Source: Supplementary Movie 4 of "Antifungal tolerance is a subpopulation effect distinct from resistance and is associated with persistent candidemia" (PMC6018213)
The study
The authors compare how C. albicans isolates respond to fluconazole, a fungistatic azole drug, using disk diffusion, broth dilution, colony and microcolony assays.

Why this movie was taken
It belongs to the microcolony assay, which follows individual cells and their progeny over time; Movies 1-4 each show a different strain in the same drug. Here the strain is SC5314, a laboratory reference strain. Log-phase cells were placed in liquid casitone medium with 10 µg/ml fluconazole, about 20-fold above their minimal inhibitory concentration, in concanavalin A-coated glass-bottomed wells at 30 °C. One field, single grey-scale panel, no fluorescent marker; the exact transmitted-light mode is not stated. Imaged with a ×10 objective. The methods give one image per hour for 48 h, but the period covered by this file is not stated; it has about 41 distinct frames, many repeated. No clock or scale bar is visible in the frames supplied; black side bars are not part of the image.

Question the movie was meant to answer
What do individual cells and their progeny do over time in this drug concentration, and do they all behave alike?

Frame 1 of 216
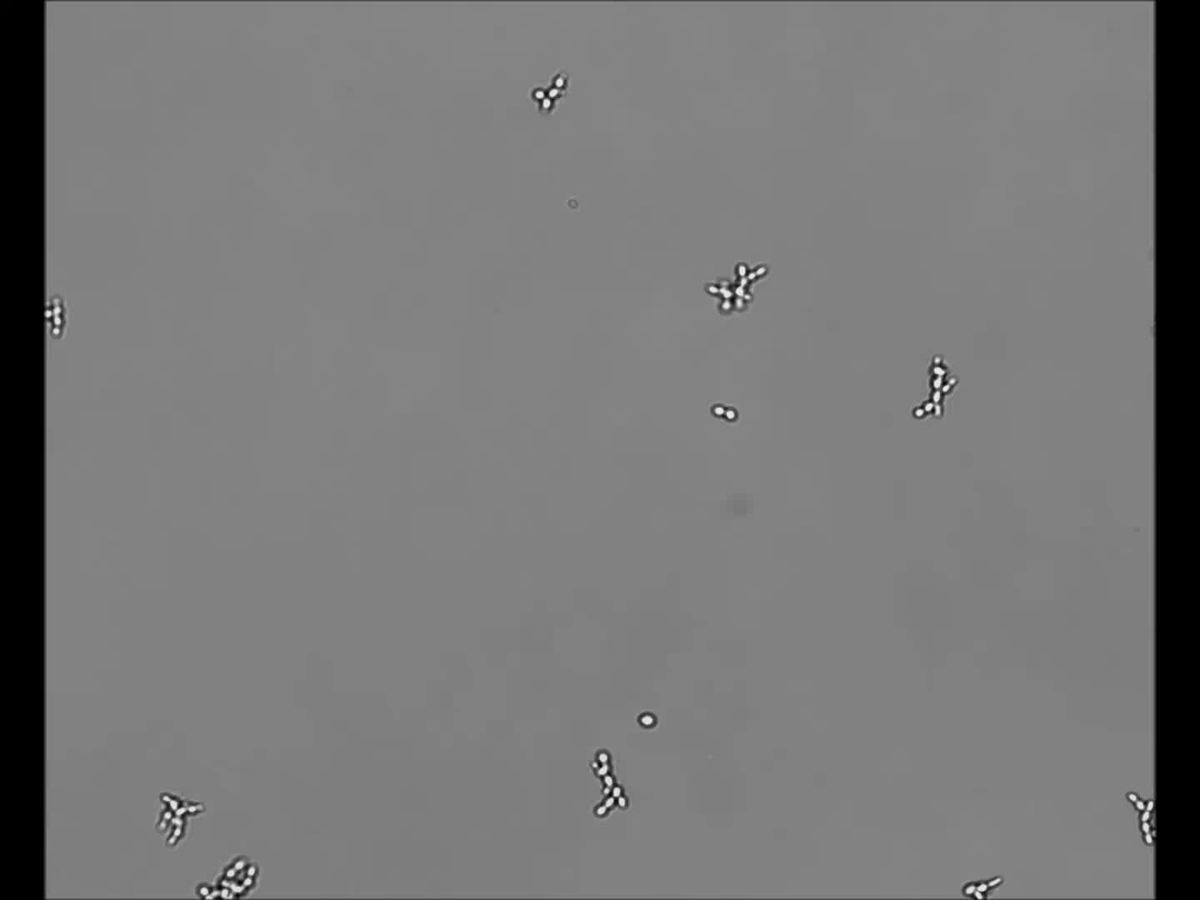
These are Candida albicans SC5314 cells, growing as budding yeast and anchored by concanavalin A, a lectin that binds the mannans of their walls. Each cell normally enlarges a bud, divides its nucleus, builds a septum and then digests it to release the daughter. All that new membrane needs ergosterol. Fluconazole blocks Erg11, the lanosterol 14α-demethylase, so from other work cells run short of ergosterol and accumulate a methylated sterol that disturbs their membranes. Arrest is usually not immediate, because existing sterol is diluted only as cells grow, and the drug generally slows or stops fungi rather than killing them. The experiment asks whether every cell stops at about 20 times the inhibitory concentration, or whether some lineages keep dividing slowly.

For now, the cells look like healthy, recently dividing yeast: ovoid, smooth-edged and refractile, with small buds on several. Most sit in branched groups of roughly four to a dozen, as expected when daughters stay attached and bud in turn; no long hyphae are visible. One pair and one lone cell show that the starting units already differ. Whether the groups were seeded as clumps or grew in drug before this frame cannot be told, so each must be judged against its own starting size.

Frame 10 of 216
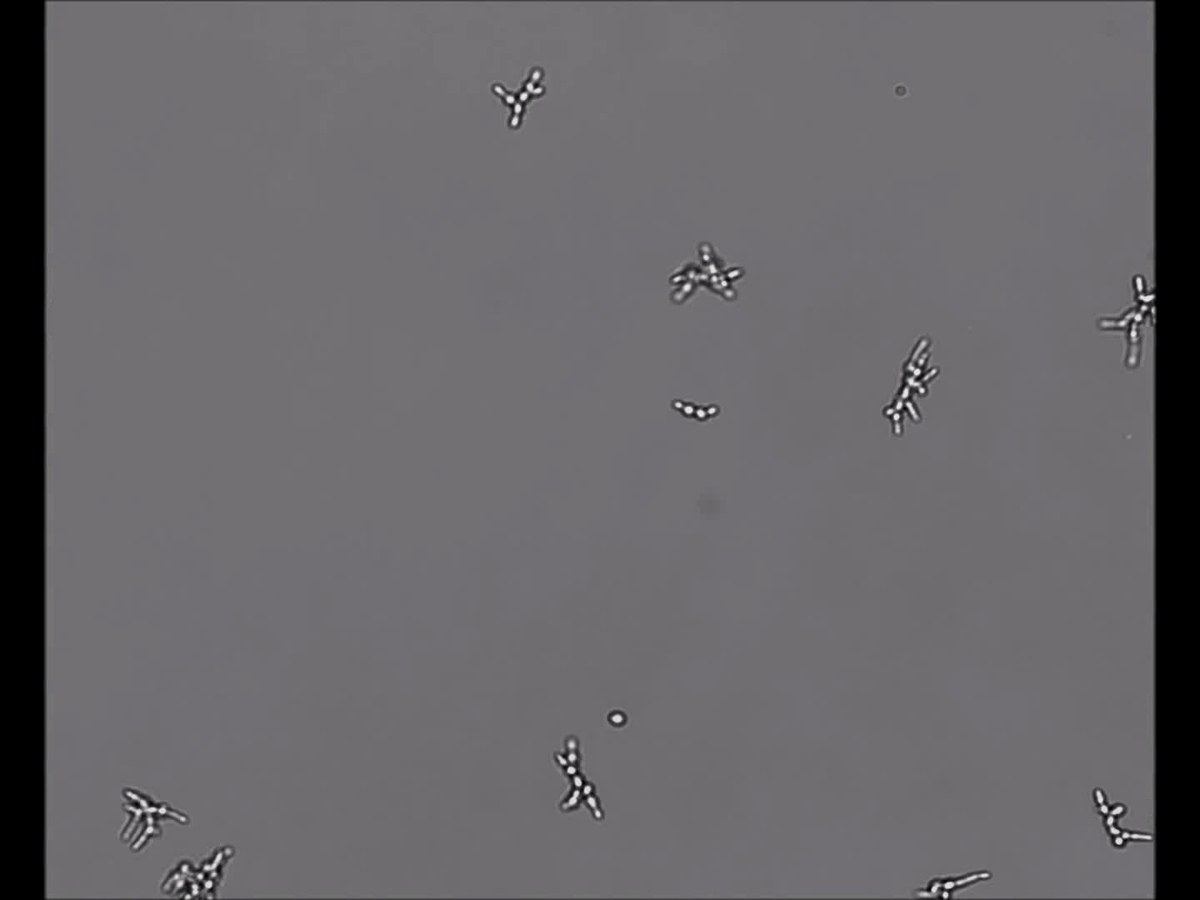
The cells are still growing in the drug: Erg11 inhibition has not yet stopped budding, probably because they still hold enough ergosterol to build membrane. The pair is now a chain of four, each cell having budded at its outer end, away from its partner. Nearly all the branched groups have lengthened their tips too. This is a single imaging interval, and the chain's area grew about 1.7-fold in it. If images are hourly that is brisk growth; if the file spans the full 48 h, the interval is nearer two hours and growth is already slower.

The new growth has a different shape. Many buds are now narrow rods rather than ovoids, so they have kept growing at the tip instead of swelling evenly, and they stay attached. This looks like early pseudohyphal growth. The switch from apical to all-round bud growth is probably delayed, by drug stress or by the medium; without a drug-free control the cause stays open.

The lone cell has made no visible bud. It may be quiescent, delayed or dead, so responses already differ between cells.

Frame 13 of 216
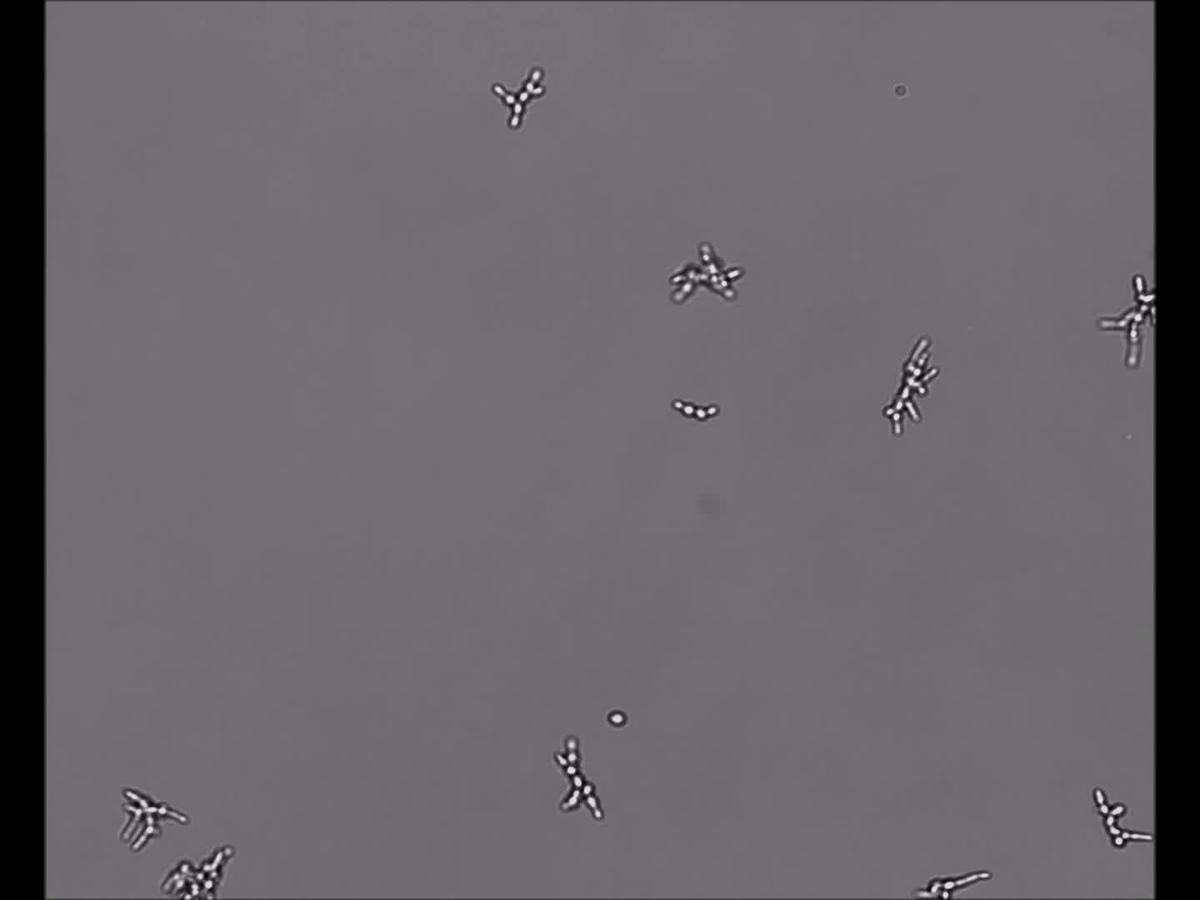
The cells show no change here, and none should be expected: this is the same exposure as before, because the file holds each of its 24 distinct images for nine frames and no biological time has passed. Every chain and branched group keeps the same tips and buds, the four-cell chain is still four cells, and the lone cell is still unbudded. This should not be read as fluconazole arrest. True arrest would have to persist across several distinct images. For the same reason, the lone cell's lack of a bud gains no further weight as evidence of quiescence or death. Whether ergosterol depletion is beginning to slow the elongating buds remains open until the next new image.

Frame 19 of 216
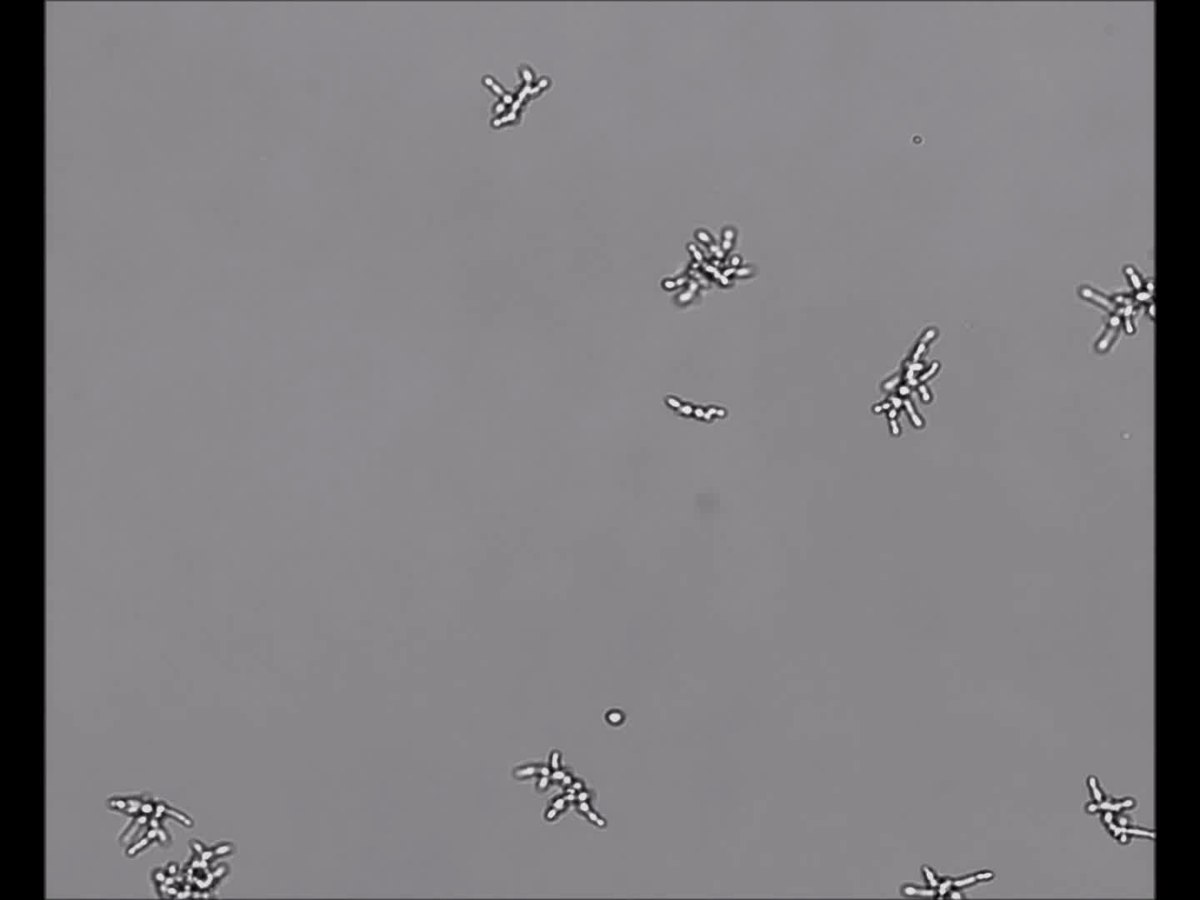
The attached cells keep dividing in fluconazole in this next image, so they can still supply membrane despite Erg11 inhibition, probably from remaining ergosterol. In other work, ergosterol is no longer enriched at growth sites after 2-3 h of fluconazole, yet budding goes on (PMC10746211). Growth now comes more from new branches than from longer tips. The large group near the four-cell chain has added several buds, its elongated neighbour has a new side arm, and the small chain has gained about one or two cells. Many buds emerge from cells behind the tips, so mothers as well as daughters are probably still cycling.

Several narrow rods now end in a rounder, brighter knob. This could be a new terminal bud, or the bud tip swelling after apical growth; focus may contribute. Some arms have also changed angle, probably pushed by crowded new buds at flexible cell junctions.

The lone cell remains unbudded for a second imaging interval, which strengthens the difference from the growing groups but does not separate quiescence from death.

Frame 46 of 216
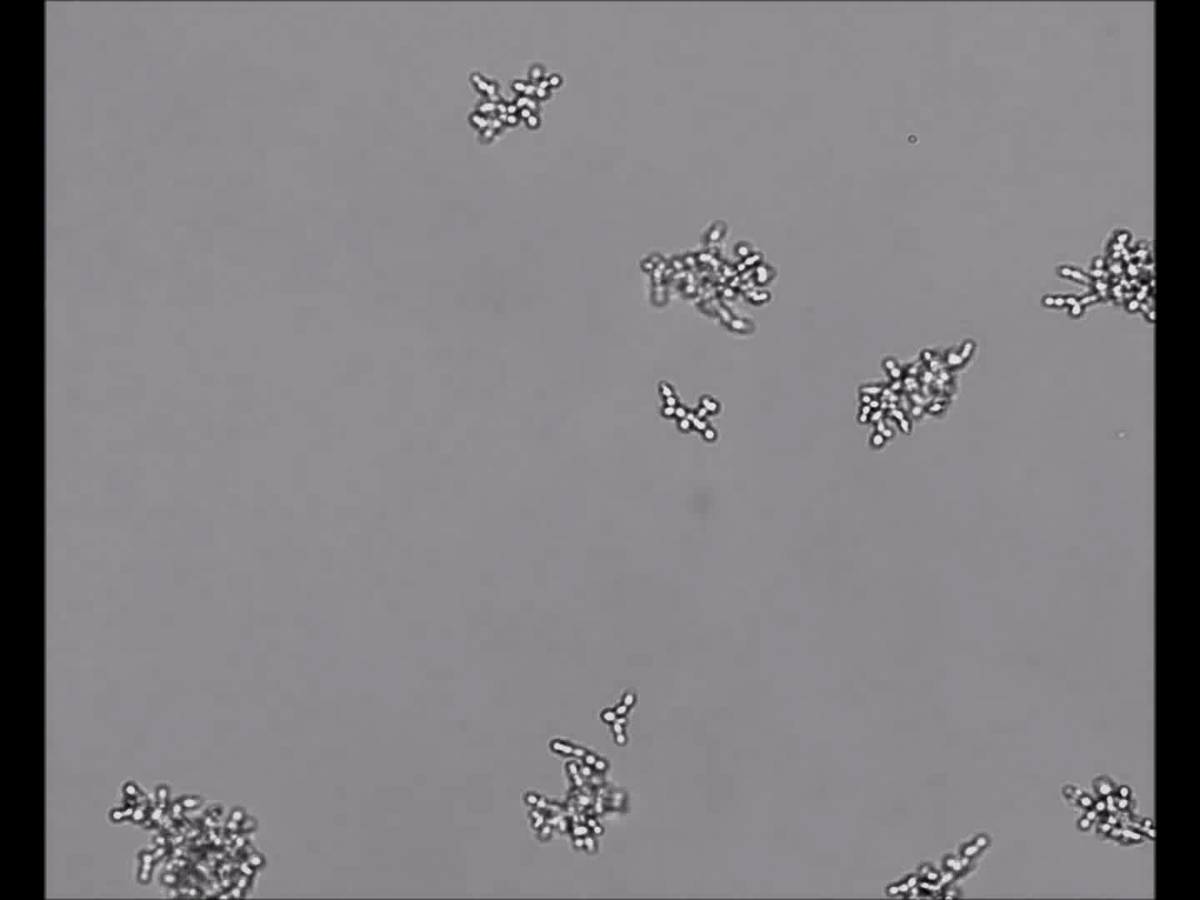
The lone cell was alive but delayed, which rules out the death I had left open. Over three imaging intervals it makes one bud, then a second, and by now is a Y of five or six cells, its new buds still attached. Its area grows about 3.5-fold, which matches what the small chain did over its own first three intervals. The small chain has meanwhile slowed, from five or six cells to about ten and only about twofold in area. A cell that has not yet grown has not diluted its sterol, so a late starter may begin with the reserve the earlier growers have already spent. Other differences between cells could explain this too.

No group has arrested. Many narrow rods have given way to chains and clusters of rounder cells, so buds are probably growing more evenly all round again and the elongated phase was at least partly temporary. Because daughters still do not detach, the large groups fill in and pile up out of the focal plane, hiding their true cell numbers, and the two neighbouring groups at the lower edge have grown into one mass.

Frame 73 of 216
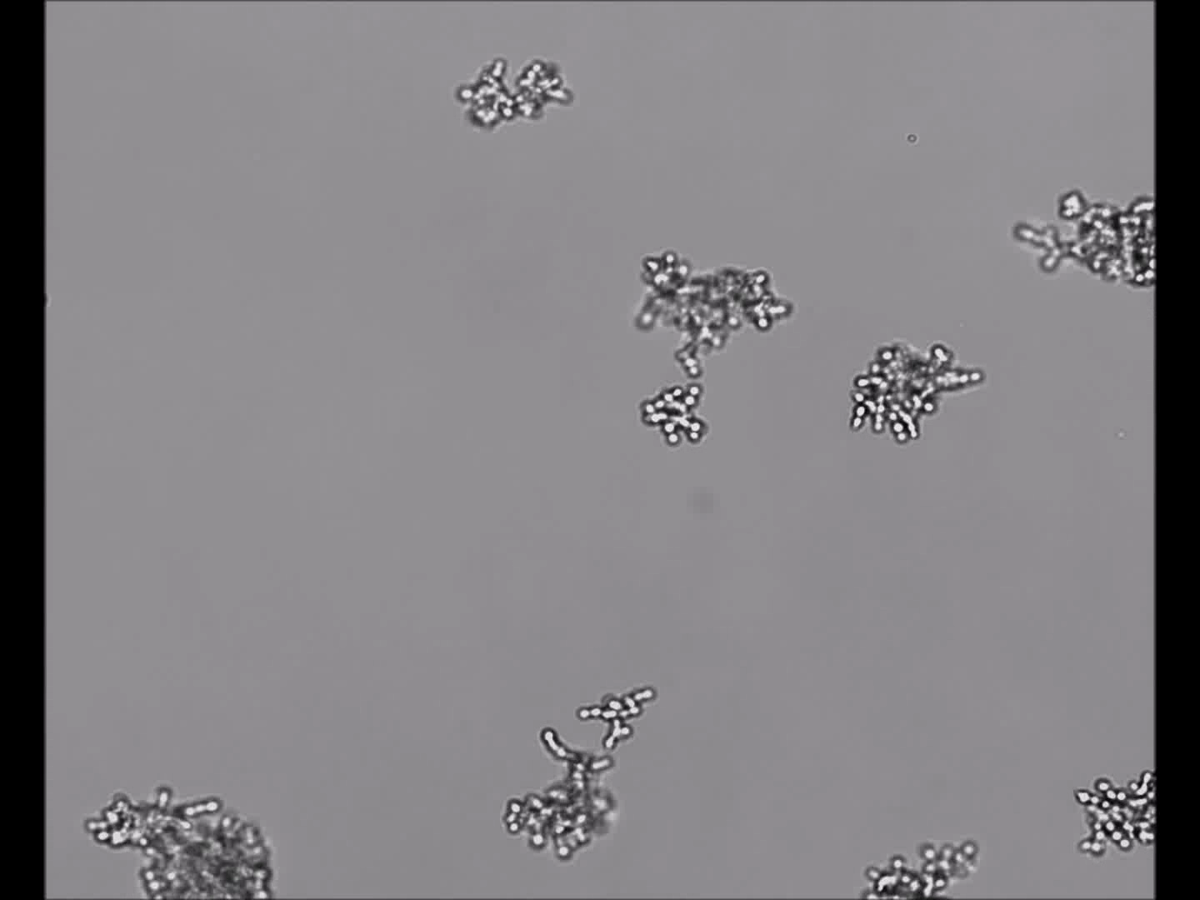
The population keeps dividing in fluconazole, but both countable groups now slow. Over three imaging intervals the late starter goes from about six cells to about thirteen, a 2.2-fold gain in area after 3.5-fold before. The small chain goes from about ten to fifteen or sixteen, growing only about 1.4-fold in area after about twofold before, although its folding hides some growth. The late starter's second three intervals again match the small chain's own second three. Slowing therefore follows how long each lineage has been growing more closely than how long it has sat in the drug, as expected if a sterol reserve is diluted with each division. Two lineages cannot prove it.

The small chain has folded into a compact cluster as buds emerge along its length. In contrast, the late starter extends narrow arms, perhaps entering the elongated phase other groups passed through earlier. A few arms elsewhere also remain elongated. The large groups thicken more than they spread, with blurred interiors, and some shift or rotate, probably because attached daughters push against each other and lift cells off the lectin coat.

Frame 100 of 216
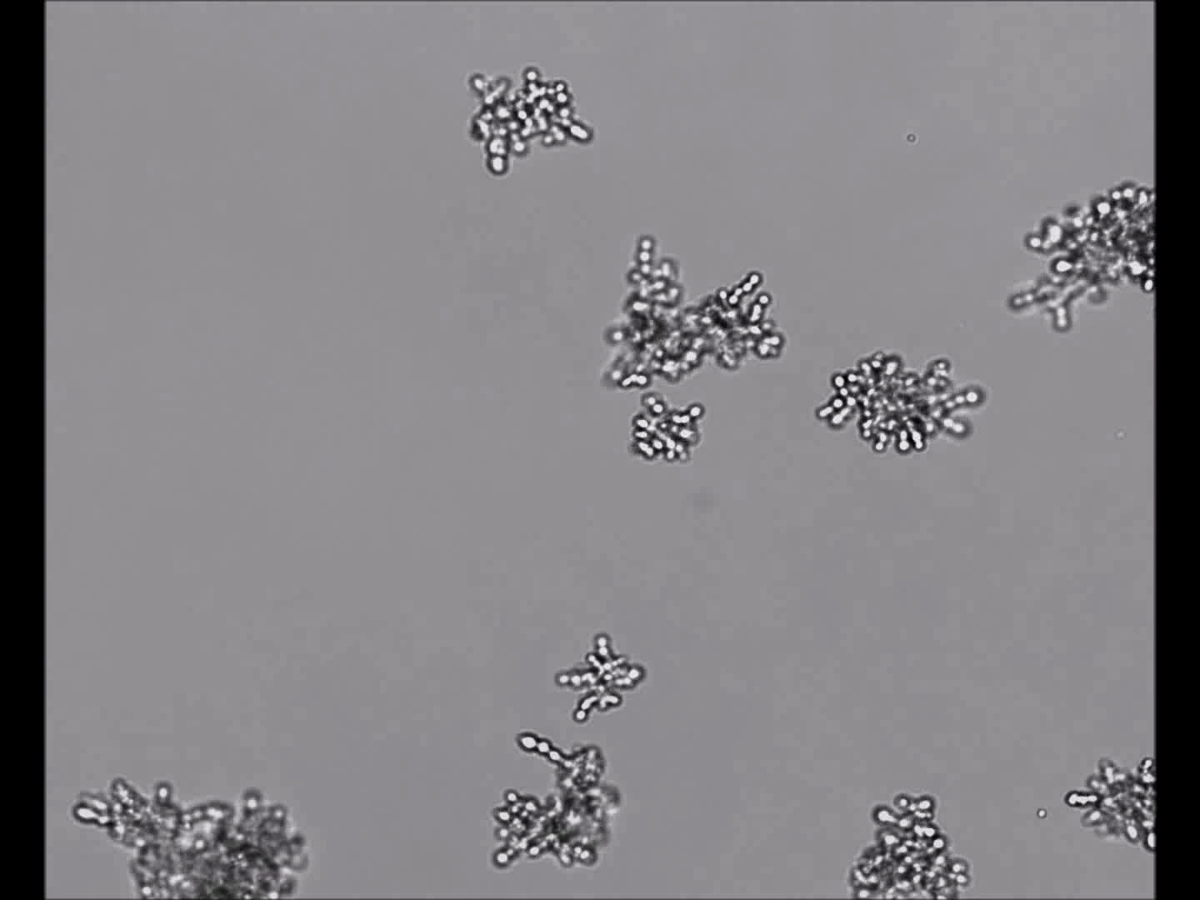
The cells are still budding in fluconazole, and growth slows further. Over three imaging intervals the late starter goes from about thirteen cells to the low twenties, growing 1.7-fold after 2.2-fold before. The small cluster goes from about sixteen to the low twenties, about 1.3-fold. The late starter has therefore already drawn level. It also gains more than the small cluster did at the same stage of its own growth, so the two lineages no longer follow one shared curve. Further ergosterol dilution would explain the slowing, but crowding, nutrient use and hidden stacked cells could contribute. No group has clearly arrested.

The late starter becomes a compact star of short chains, so my suggestion that it was entering an elongated phase looks weaker. A smooth, curved arm on its neighbour is now a chain of distinct oval cells, probably through septation and rounding. Several tip cells, especially in the uppermost group, look larger than nearby cells. They may be enlarging because division lags behind growth, although focus also affects apparent size.

The large group above the small cluster rearranges abruptly, swinging an arm away, and the late starter rotates. Both are probably pivoting on few lectin-bound cells, so changed outlines are not all new growth.

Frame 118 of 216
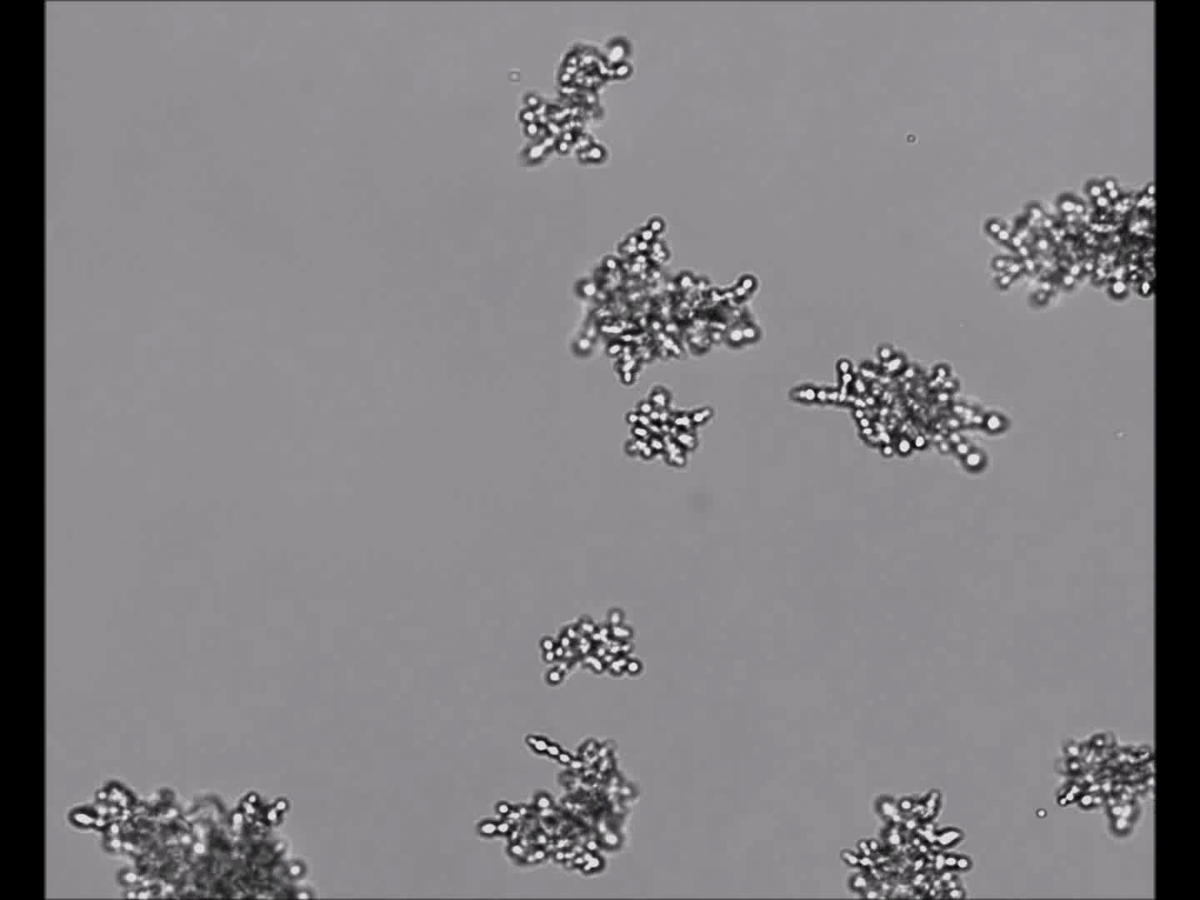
The cells are still dividing in fluconazole, slowly and unevenly, over two imaging intervals. The late starter gains about a fifth in area and is now the larger of the two small groups, with roughly 26 cells against 22. Its gain per interval, about 11%, is lower than the roughly 19% before, so its slowdown is still deepening. The small cluster changes less, mainly through one arm lengthening by about a cell. The thin arm on the late starter's neighbour is not idle: its enlarged tip cell has put out a narrow terminal bud.

The idea of enlarged cells gains some support. In the group to the right of the small cluster, two arms on the far side now end in round cells larger than those behind them, while a thin new chain with a small terminal bud extends toward the small cluster. The uppermost group also has a large tip cell. In other work, roughly a third of fluconazole-treated C. albicans cells were large with extra DNA after 8 h (PMC3958355); this movie cannot show ploidy, and focus may exaggerate size.

The uppermost group pivots and the late starter folds, probably on few lectin-bound cells.

